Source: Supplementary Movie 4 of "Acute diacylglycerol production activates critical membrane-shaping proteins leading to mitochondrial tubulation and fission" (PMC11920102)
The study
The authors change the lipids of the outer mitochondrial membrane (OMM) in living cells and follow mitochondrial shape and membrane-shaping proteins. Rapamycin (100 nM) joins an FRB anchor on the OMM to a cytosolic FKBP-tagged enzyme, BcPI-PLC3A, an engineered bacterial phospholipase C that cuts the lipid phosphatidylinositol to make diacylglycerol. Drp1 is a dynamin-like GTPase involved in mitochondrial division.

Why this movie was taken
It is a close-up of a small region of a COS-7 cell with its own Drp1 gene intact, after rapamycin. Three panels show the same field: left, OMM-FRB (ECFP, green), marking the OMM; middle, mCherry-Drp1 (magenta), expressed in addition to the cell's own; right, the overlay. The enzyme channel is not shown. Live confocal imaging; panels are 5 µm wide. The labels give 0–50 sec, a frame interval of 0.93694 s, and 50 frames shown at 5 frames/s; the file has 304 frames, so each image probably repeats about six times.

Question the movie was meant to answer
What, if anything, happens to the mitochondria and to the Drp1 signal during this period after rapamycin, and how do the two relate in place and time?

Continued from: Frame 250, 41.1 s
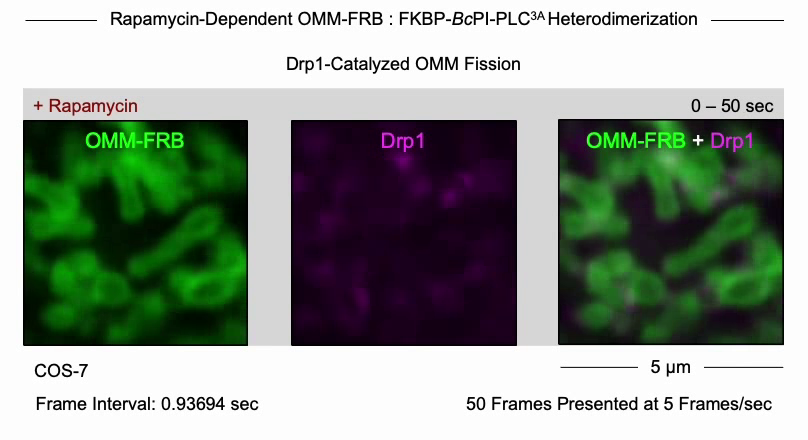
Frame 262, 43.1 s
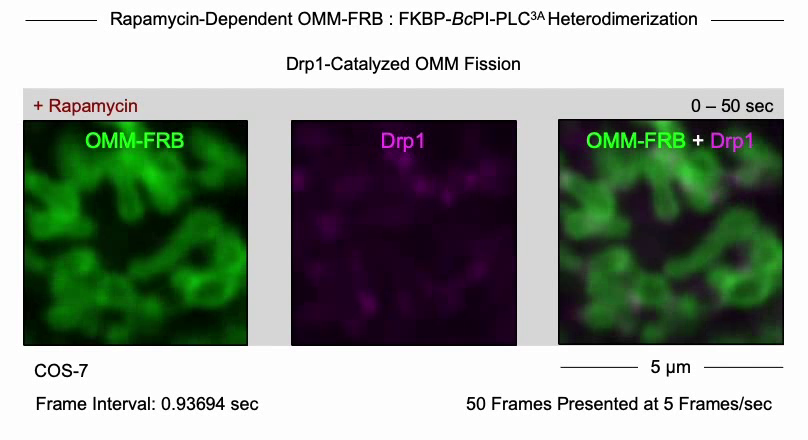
The thicker tubule, one daughter of the cut at the bend, reconnects or at least makes renewed contact with the hooked mitochondrion at its far end. Its wide end is still closed and separate at 41.1 s, leans toward the neighbour by about 42 s, and in the last acquired image arches over so that OMM-FRB runs continuously between them. The two were in contact before about 31 s, so a tether or repeated overlap is likely; fusion is possible, but an OMM marker alone cannot prove it. My "free daughter" therefore held only briefly, although the cut end still does not rejoin the slender stump.

Drp1 shows no strong punctum at this new contact. The upper-right pair spreads into several weaker spots, while the streak beside the lower bulb shortens into a compact punctum, probably by local rearrangement. The OMM of the bulb and its lobed neighbours blurs together there, so tighter packing or a focus change hides whether that site is cut.

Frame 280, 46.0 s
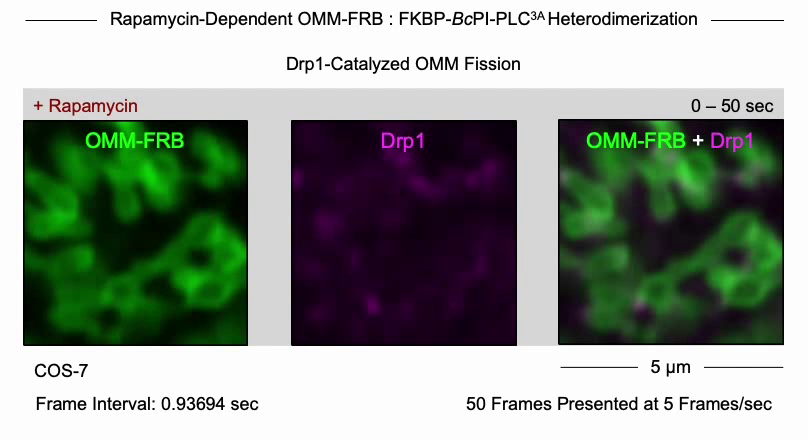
The thicker tubule, a daughter of the bend cut, now touches a different mitochondrion with its cut end. At 43.1 s that end stops short of the lower bulb. It reaches toward the bulb's ring-like OMM by about 44.6 s, and from about 45.5 s a thin OMM strand runs between them. A freshly cut end can therefore meet a new partner within about 15 s, probably through motor- or tension-driven movement. The OMM signal would look the same for a tether, overlap or early fusion. The tubule also keeps its contact with the hooked mitochondrion and now presses against that mitochondrion's inner lobe, so contact is rebuilding the network here even though the original cut has not rejoined.

Drp1 forms no punctum at the new strand. It persists as a compact spot at the edge of the small gap between the bulb's base and its lobed neighbours, where the OMM still continues around the gap. Its upper-right spots rearrange into a short streak and a separate patch, with no clear cut at either.

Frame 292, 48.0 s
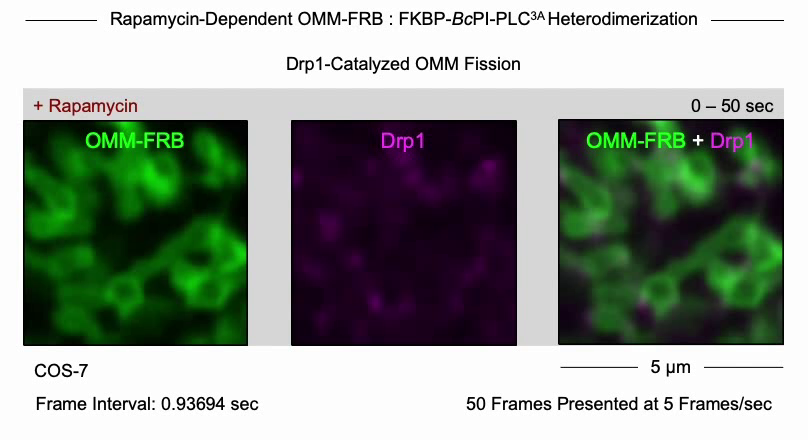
The thicker tubule, a daughter of the bend cut, firms up its link with the lower bulb. The OMM strand between them, thin and blurred at 46.0 s, is clearer from about 46.7 s, and by 48.0 s it runs without a visible gap into the bulb, whose OMM is now a crisp ring. Contact that lasts at least 2 s and becomes better defined suggests a tether or early fusion more than a passing touch, although sharper focus on the bulb contributes and OMM-FRB cannot show membrane merger. The tubule also keeps its contact with the hooked mitochondrion, and the original cut stays open.

Drp1 again forms no strong punctum on this strand. Its compact spot at the bulb's base keeps nearly the same brightness, and a fainter one becomes slightly clearer farther along the ring's lower edge, probably by local recruitment. The bulb's link to its lobed neighbours looks dimmer, but it is not resolved as cut. At the upper right, the Drp1 streak fades as the separate patch brightens, without a new break.

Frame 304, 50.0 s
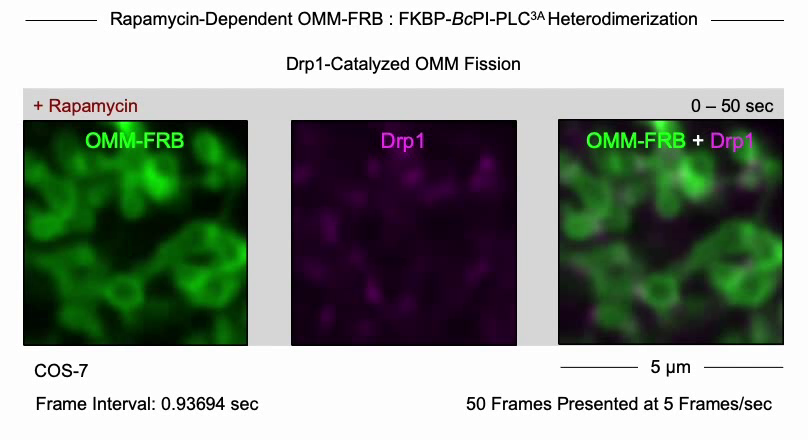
Drp1 shifts to the flank where the lower bulb meets its lobed neighbour, but the OMM there is not cut. The OMM link that dimmed by 48.0 s becomes broader and clearer from about 49.0 s, so that dimming was not the start of a division. The compact Drp1 spot at the bulb's base is replaced by an elongated, slightly dimmer one about 0.2 µm along this flank, probably the same assembly moving or rearranging as the bodies shift.

The thicker tubule keeps its OMM strand to the bulb and packs more tightly against the hooked mitochondrion, narrowing the space between them. Contact still cannot be told from fusion, and the original bend cut has not rejoined.

Over the movie, Drp1 held the bend for almost 20 s before the best-supported division; only a faint remnant, moved about 0.4 µm onto the thinning neck, was left when the gap appeared. Another assembly stayed by the lower short mitochondrion and bulb for most of the movie without a proven cut. Without a control in this movie, the division cannot be attributed to the phospholipase.

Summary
Mitochondrial shape reflects a balance of division, contact or fusion, and movement. From other work, Drp1 assembles on the OMM and uses GTP hydrolysis to constrict it. Here, soon after rapamycin, a partly connected network with long, slender tubules became more broken up and rounder; some ring-like OMM outlines were present from the start, and clearer ones appeared by 37–50 s. A left-edge mitochondrion probably divided or pinched by 3.3 s, with Drp1 on its body about 0.4–0.5 µm from the dip. Drp1 built up at a tubule bend by 10.1 s, was brightest at about 20.6 s, and fell to a faint remnant at 28–29 s. The OMM thinned just above the bend by 30.4 s and showed a gap by 31.4 s; the slender end then drew back about 0.3 µm and rounded into a ring-like stump. A second Drp1 punctum stayed by the lower short mitochondrion and then the bulb beside it for most of the movie: separation of the bulb on one flank looked likely by 39–41 s, while the flank with the punctum was never resolved as cut. From 43 s one daughter of the bend cut made new contacts. From about 26–28 s the brightest Drp1 puncta became fewer although average Drp1 signal did not fall, which suggests disassembly or redistribution more than bleaching.

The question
The movie answers this partly. Mitochondria divide, most convincingly beside the bend: Drp1 is compact there at 16.2 s and weaker at 27.2 s, the gap opens by 31.4 s, and the ends remain apart at 39.1 and 50.0 s. Drp1 thus precedes the visible cut by about 20 s. The gap lies about 0.4 µm from the compact punctum, on the slender tubule, where a faint Drp1 remnant had moved by 30.4 s. This fits Drp1-assisted division without showing that Drp1 made the final cut. Occupancy alone does not predict division, since several puncta persist without one; in U2OS cells about 6% of bright puncta divided a mitochondrion within 10 min, on average 76 s after forming [PMC4755738].

This movie alone cannot test lipid dependence or Drp1 requirement. Companion movies of the paper help. In the whole-cell movie of this same field, which starts 3–5 s after rapamycin, enzyme on the OMM rises throughout the 50 s, about doubling between the first and last 10 s, but the diacylglycerol probe gathers there detectably only from about 70–80 s. The bend division therefore comes early, before a visible probe rise, and could be ordinary division or a response to lipid change below the probe's detection. In Drp1-knockout HeLa cells 15 min after rapamycin, mitochondria are rounded bulbs still joined by thin tubules, which supports a need for Drp1 in the final cut but not in rounding.

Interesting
First, Drp1 dwelt at the bend for almost 20 s, then mostly left 2–3 s before the gap, while a remnant shifted onto the neck that broke. It may constrict the OMM, move or rearrange, and need few molecules at the end, or tension may break a weakened neck. I am moderately sure of the order and offset, from one event near the resolution limit; faster volumetric super-resolution imaging with endogenously tagged Drp1, OMM and matrix markers could test it.

Second, the freshly cut end touched the lower bulb by about 45.5 s, some 14 s after the gap appeared, and stayed in contact. This could be tethering or early fusion. I am fairly sure of contact and unsure of fusion; photoactivated matrix GFP, with and without mitofusins, would tell them apart.

Third, bright Drp1 puncta declined as the enzyme accumulated. Lipid change may loosen Drp1 assemblies, completed divisions may release them, or part of the drop may be focus. I am fairly sure of the decline here and unsure of the cause; inactive enzyme, z-stacks and a more sensitive diacylglycerol probe would help.

